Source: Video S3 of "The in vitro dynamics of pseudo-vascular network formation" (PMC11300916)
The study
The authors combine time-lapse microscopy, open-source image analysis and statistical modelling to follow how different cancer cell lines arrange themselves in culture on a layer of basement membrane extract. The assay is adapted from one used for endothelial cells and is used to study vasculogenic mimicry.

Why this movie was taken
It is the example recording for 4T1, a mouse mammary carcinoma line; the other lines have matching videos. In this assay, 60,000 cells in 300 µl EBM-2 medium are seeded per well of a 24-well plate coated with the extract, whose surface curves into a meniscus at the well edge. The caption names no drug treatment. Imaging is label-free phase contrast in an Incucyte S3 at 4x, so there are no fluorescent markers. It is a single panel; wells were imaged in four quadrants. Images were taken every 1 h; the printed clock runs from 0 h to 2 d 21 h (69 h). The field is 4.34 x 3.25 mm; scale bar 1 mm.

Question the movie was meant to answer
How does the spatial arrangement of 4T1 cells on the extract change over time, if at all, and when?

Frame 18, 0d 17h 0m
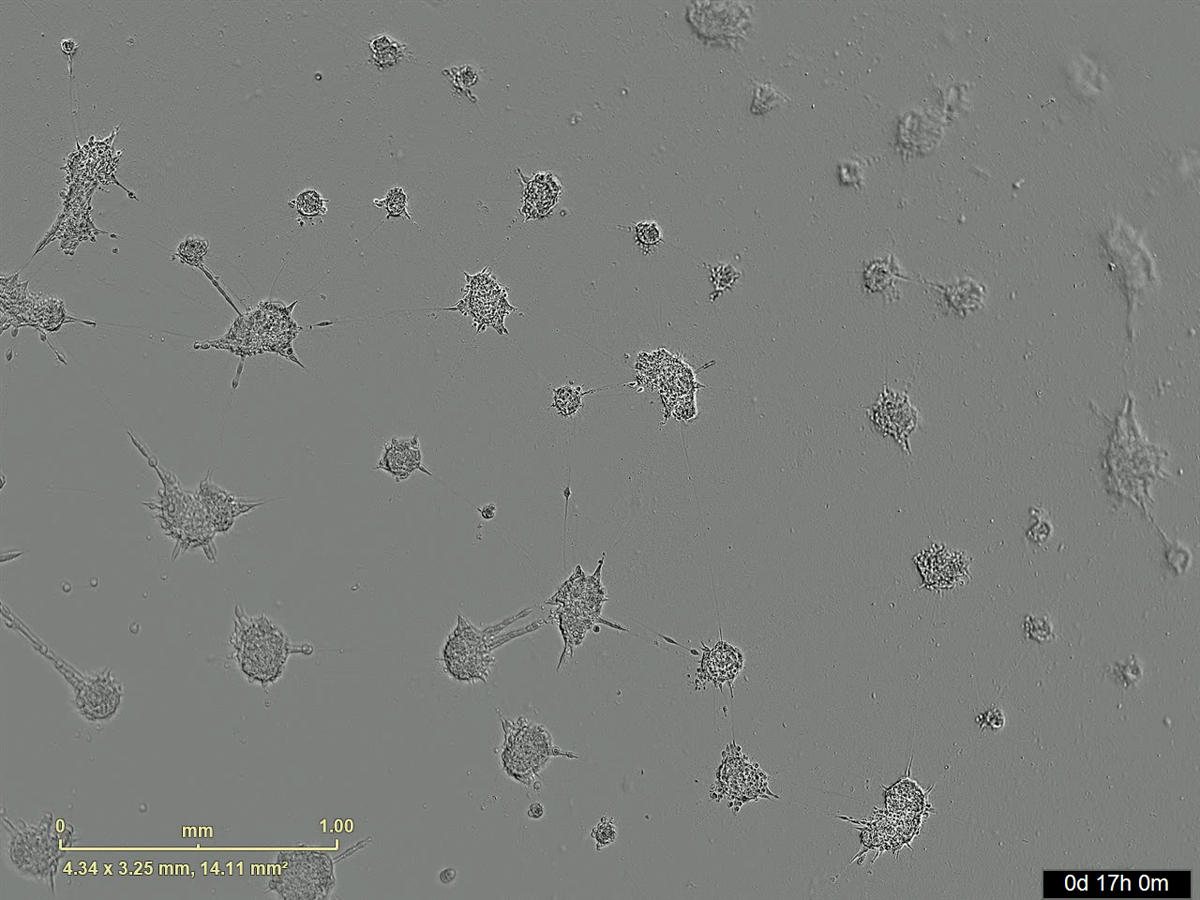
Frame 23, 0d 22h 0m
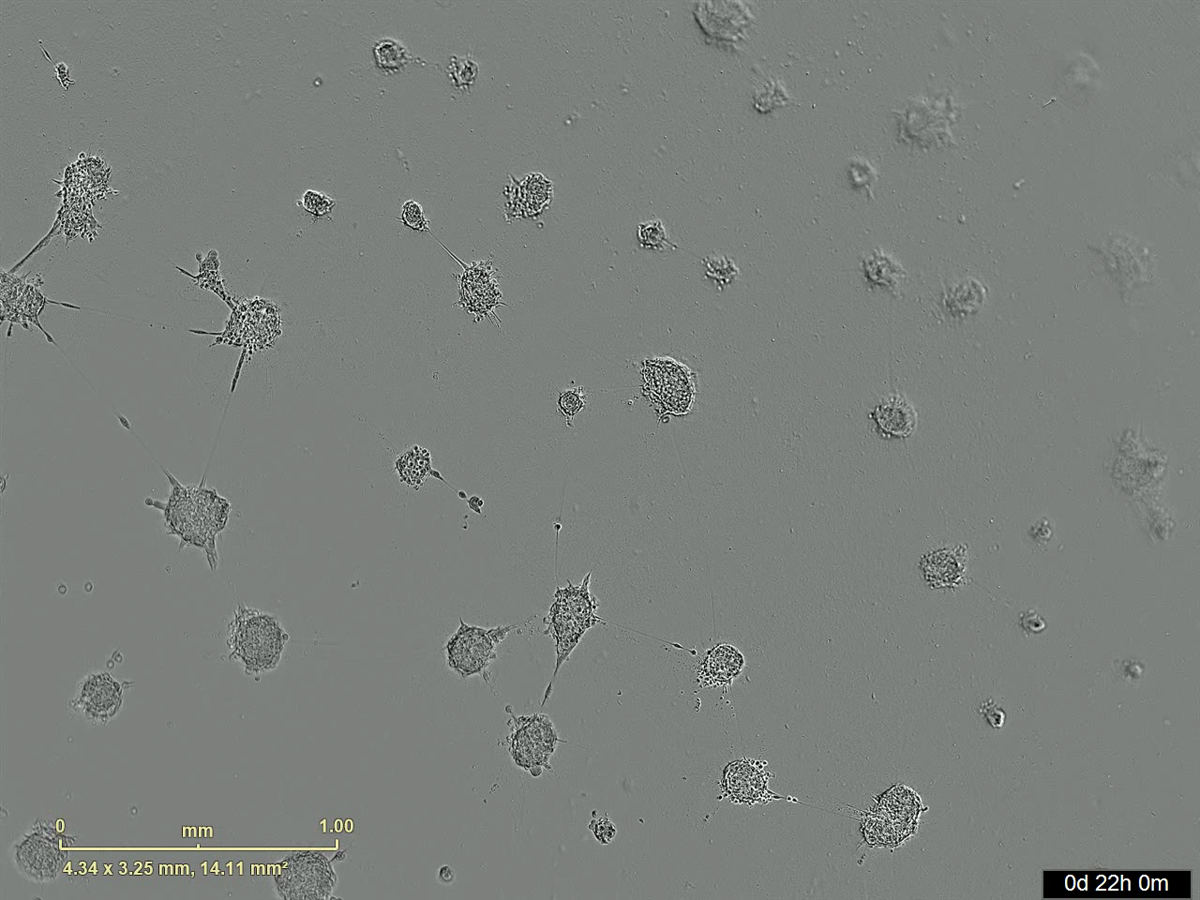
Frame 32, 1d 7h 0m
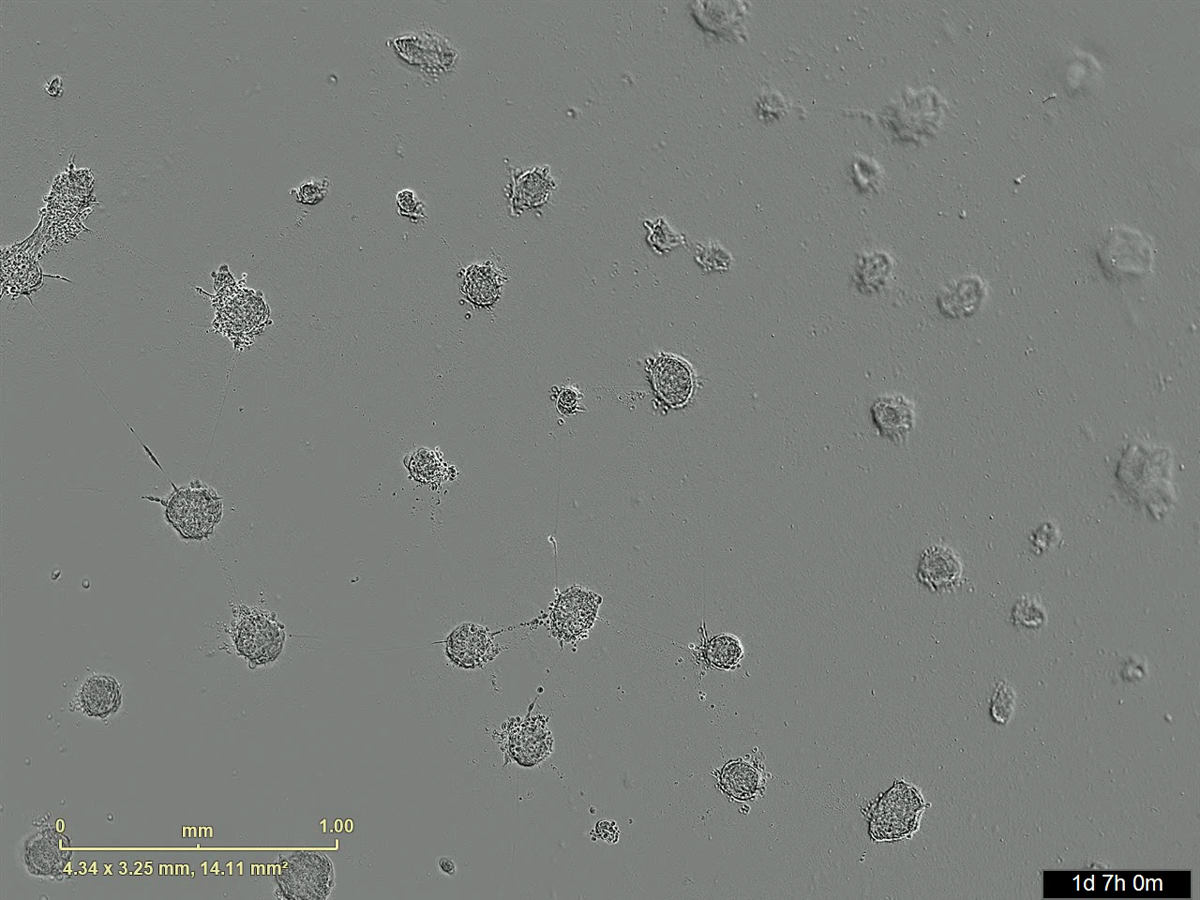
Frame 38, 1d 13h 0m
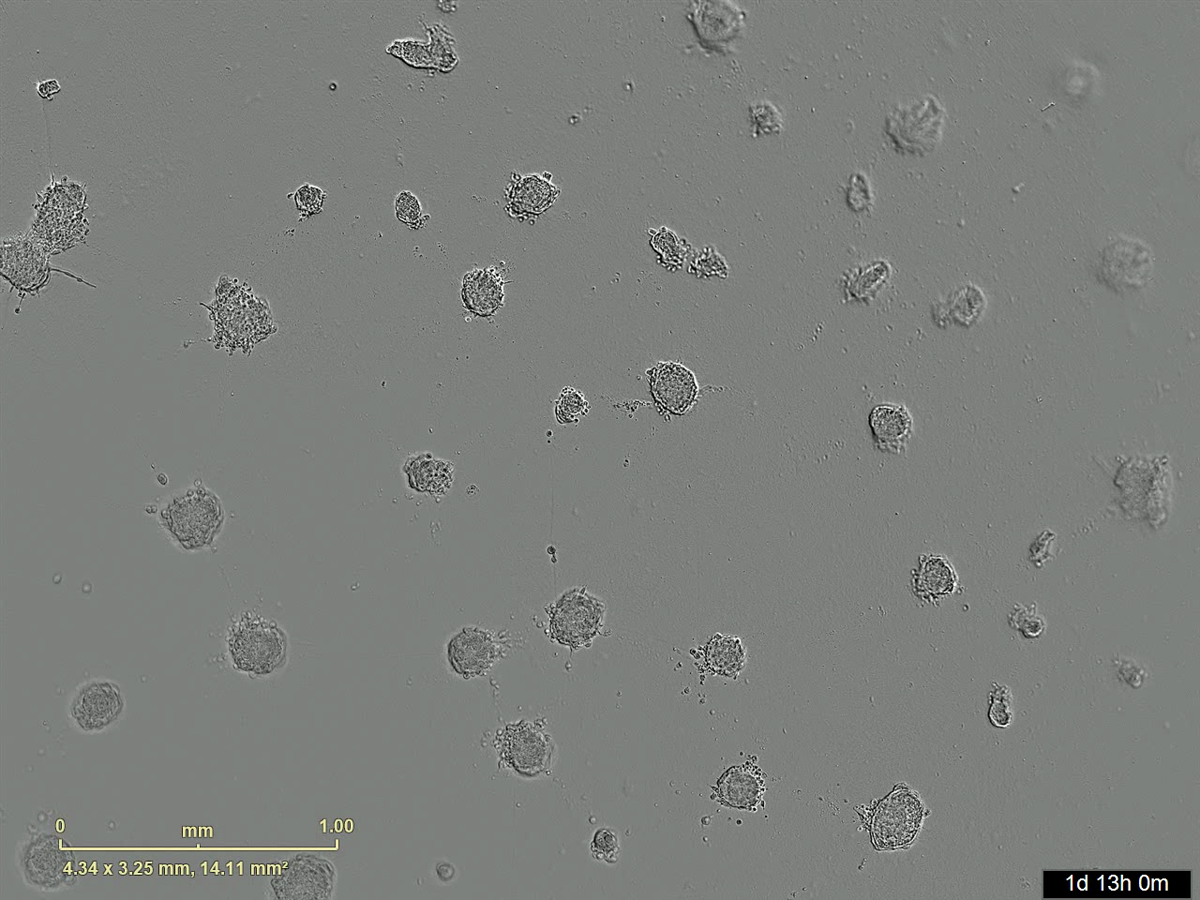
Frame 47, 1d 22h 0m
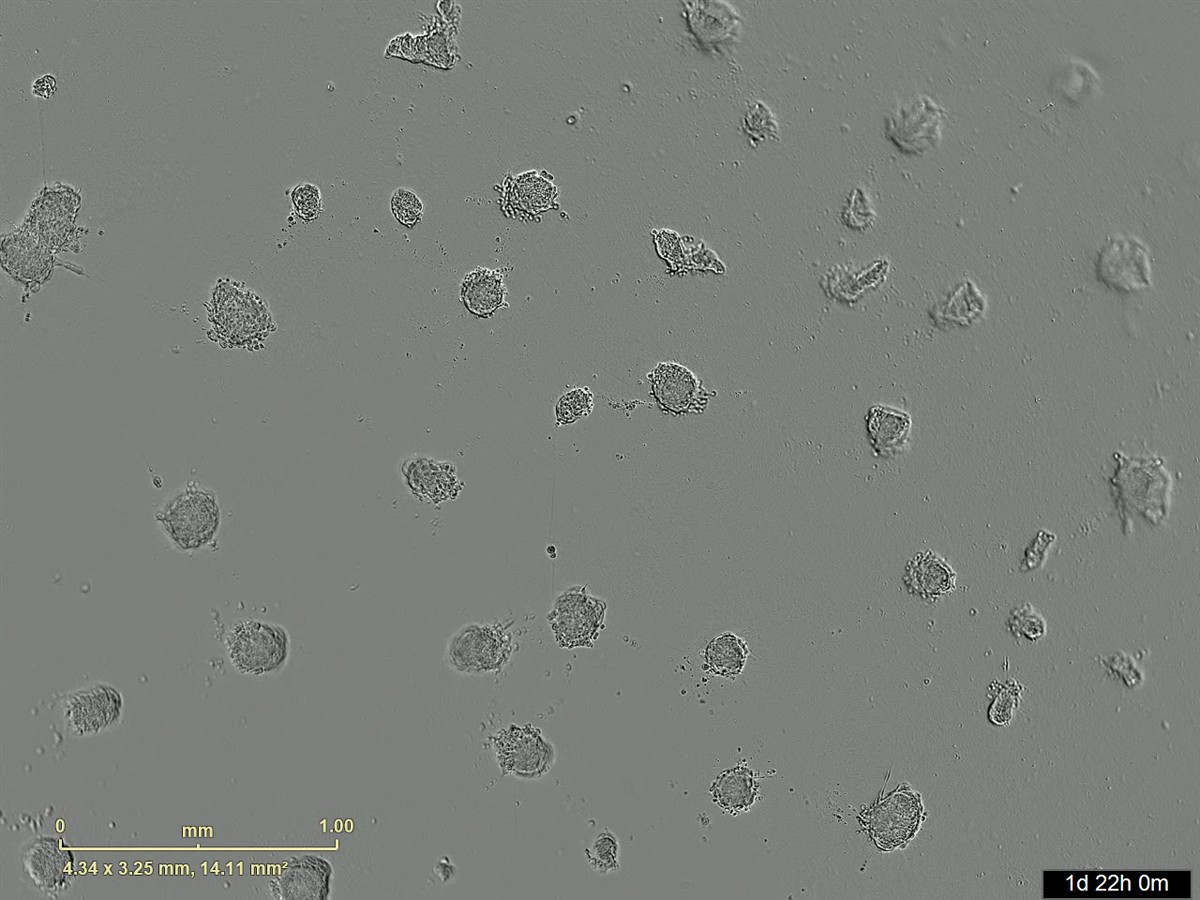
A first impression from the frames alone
A contact lost on day 1 is rebuilt along the same granule-marked path on day 3. Seen: a thin tie linked the small island and the crescent at about 17-19 h and was gone by 21-22 h. A row of granules then marked the same gap for more than a day while spacing changed little. From about 2d 7h the small island put a straight process along that axis, and the pair closed to contact by 2d 21h. Established: contractile cells can leave lasting strain or aligned material in matrix. Inference: the lost tie left a mechanical or adhesive track (aligned gel, deposited matrix or cell remnants) that later guided protrusion and pull, so the gel would hold a memory of the collapsed network. The notes treat the early tie and late approach separately. This is one pair, and proximity alone could explain it.

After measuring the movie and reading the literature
Two separated tumour-cell clumps touch again
Two mouse breast-cancer cell clumps whose connecting strand had faded moved back together about two days later, but in this one recording once-connected clumps rejoined no more often than equally near ones with no scored strand, so a memory in the gel is neither shown nor needed.

4T1 cells on basement membrane extract first form a net, which retracts into islands. This finding rests on one pair in one movie, and the proposed cause, a memory in the gel, could not be tested: no matrix or force was imaged.

What is seen: the two islands shared a cable at 6-7 h that was gone by 8 h. A thin thread then spanned the gap, clearest at 17-18 h, and faded around 21-23 h with faint pieces left. At 55-60 h the small island sent out a straight spike, and by 67-69 h the pair was touching or nearly so. Their centres came 140 um closer after 33 h. Loss and return of contact are real.

"The same granule-marked path" is only partly right. The main granule patch lay beside the thread, 55-65 um from its clear position and 35-45 um from its later faint one. It began as a rounded body while the thread was still there. The spike crossed above the patch. It sloped about 16 degrees away from the clear thread but only 5-7 degrees from the faint later trace, so whether it reused the path is unresolved. The island had been stretching toward its neighbour since about 37-40 h, before the spike.

Did former links predict reunion? Among equally near pairs, 2 of 8 once-tied and 4 of 19 with no scored tie approached by more than 30 um (p=1.0); other ways of counting also showed no difference. Some results lean the other way. Of the ten strongest outgrowers, five pointed at a former partner (2.8 expected, p=0.11) and two at an untied neighbour. A second island grew toward its former partner rather than an almost equally near neighbour, without contact. But all five former partners hit were also nearest neighbours, so proximity explains them equally well. Ties were not scored blind, and small numbers cannot exclude a modest effect. Granules tended to lie on former ties (p=0.059), yet three debris-marked ties never closed.

Sampled frames of four other movies showed no rebuilt tie, a weak check.

In the source paper, the 4T1 panels I opened, Figs 2 and 5 and Supplementary S1, S2, S3 and S5, all end by 15 h, and the passages read mention no late re-contact. The nearest paper opened shows tumour aggregates in Matrigel merging after cells extend, meet and contract. Cell footprints and membrane tracks that guide cells are also published. What is left as new is one previously linked pair, with no evidence that the earlier link mattered. Ordinary coalescence with the nearest neighbour is the best reading; pulling is inferred.

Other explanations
(1) Gel or adhesive memory of the lost tie (about 12%). For: spike within a few px of the late faint thread; lines persist along another former tie (260,655 to 465,655 at frames 36-40); island b grows within 5 deg of former partner a, not toward c at nearly equal distance (106 and 108 px), with parallel spikes on day 3; X puts a lobe within 3 deg of former partner W; direction counts above lean this way. Against: no distance-matched enrichment (2 of 8 vs 4 of 19); C-D, E-F, W-X and Z-a were tied and did not close. (2) Contact never truly lost (about 12%): a thread too fine for 4x persisted. For: faint pieces to frames 25-32. Against: nothing separable from granules after about frame 35. Not testable here. (3) Granules themselves guide or attract the advancing front (about 5%): spike runs above the main patch, though the broad front later covers it. Not testable here. (4) Drift or focus artefact (about 1%): frame offsets are 3-9 px, while J's centre moved 35 px after registration.

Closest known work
Nearest opened: PMC4366230 (by passage), tumour aggregates in Matrigel coalesce when cells extend, meet, form a cable and contract, moving the smaller aggregate to the larger. Same: protrusion across a gap, smaller clump moves in. Differs: embedded culture, later times (about 140-400 h), other lines, no earlier tie. Left as new: only one 4T1 pair on BME that had been linked before, with no evidence that this mattered. PMC8257581 (opened by passage): single cells on micropatterns leave long-lived footprints that steer later paths. PMC10431708 (opened by passage): fibroblast membrane tracks last days and guide cancer cells. PMC5338862, PMC6590889 and PMC6327038 not opened, abstracts only: aggregate coalescence and force-driven matrix reorganisation. I found no paper, in 7 searches or fewer, on islands from a collapsed network rebuilding a specific lost link; absence is not proof.

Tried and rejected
Edge-to-edge gaps were contaminated by debris, so centre distances were used. Automatic tie scoring did not separate ties cleanly, so ties were scored by eye. My first comparison (2 of 13 tied against 12 of 35 untied, median +27 against -15 um, p=0.10) was not distance-matched and was inflated by islands H and I, which had merged and were split by hand; a check replaces it. All-island outgrowth: 5 of 28 former-partner directions within 30 deg, 5 of 31 untied, equal to chance. Granules on former ties: median ratio 1.25 for 12 tied against 0.96 for 35 untied, p=0.059: suggestive, not shown; the focal pair gave no value because its mask covered the gap. Debris rows are visible on E-F, W-X and Z-a, none of which closed. Local gel registration failed to be reliable (error 0.94-0.99; one patch jumped by tens of px), so no gel strain is claimed.

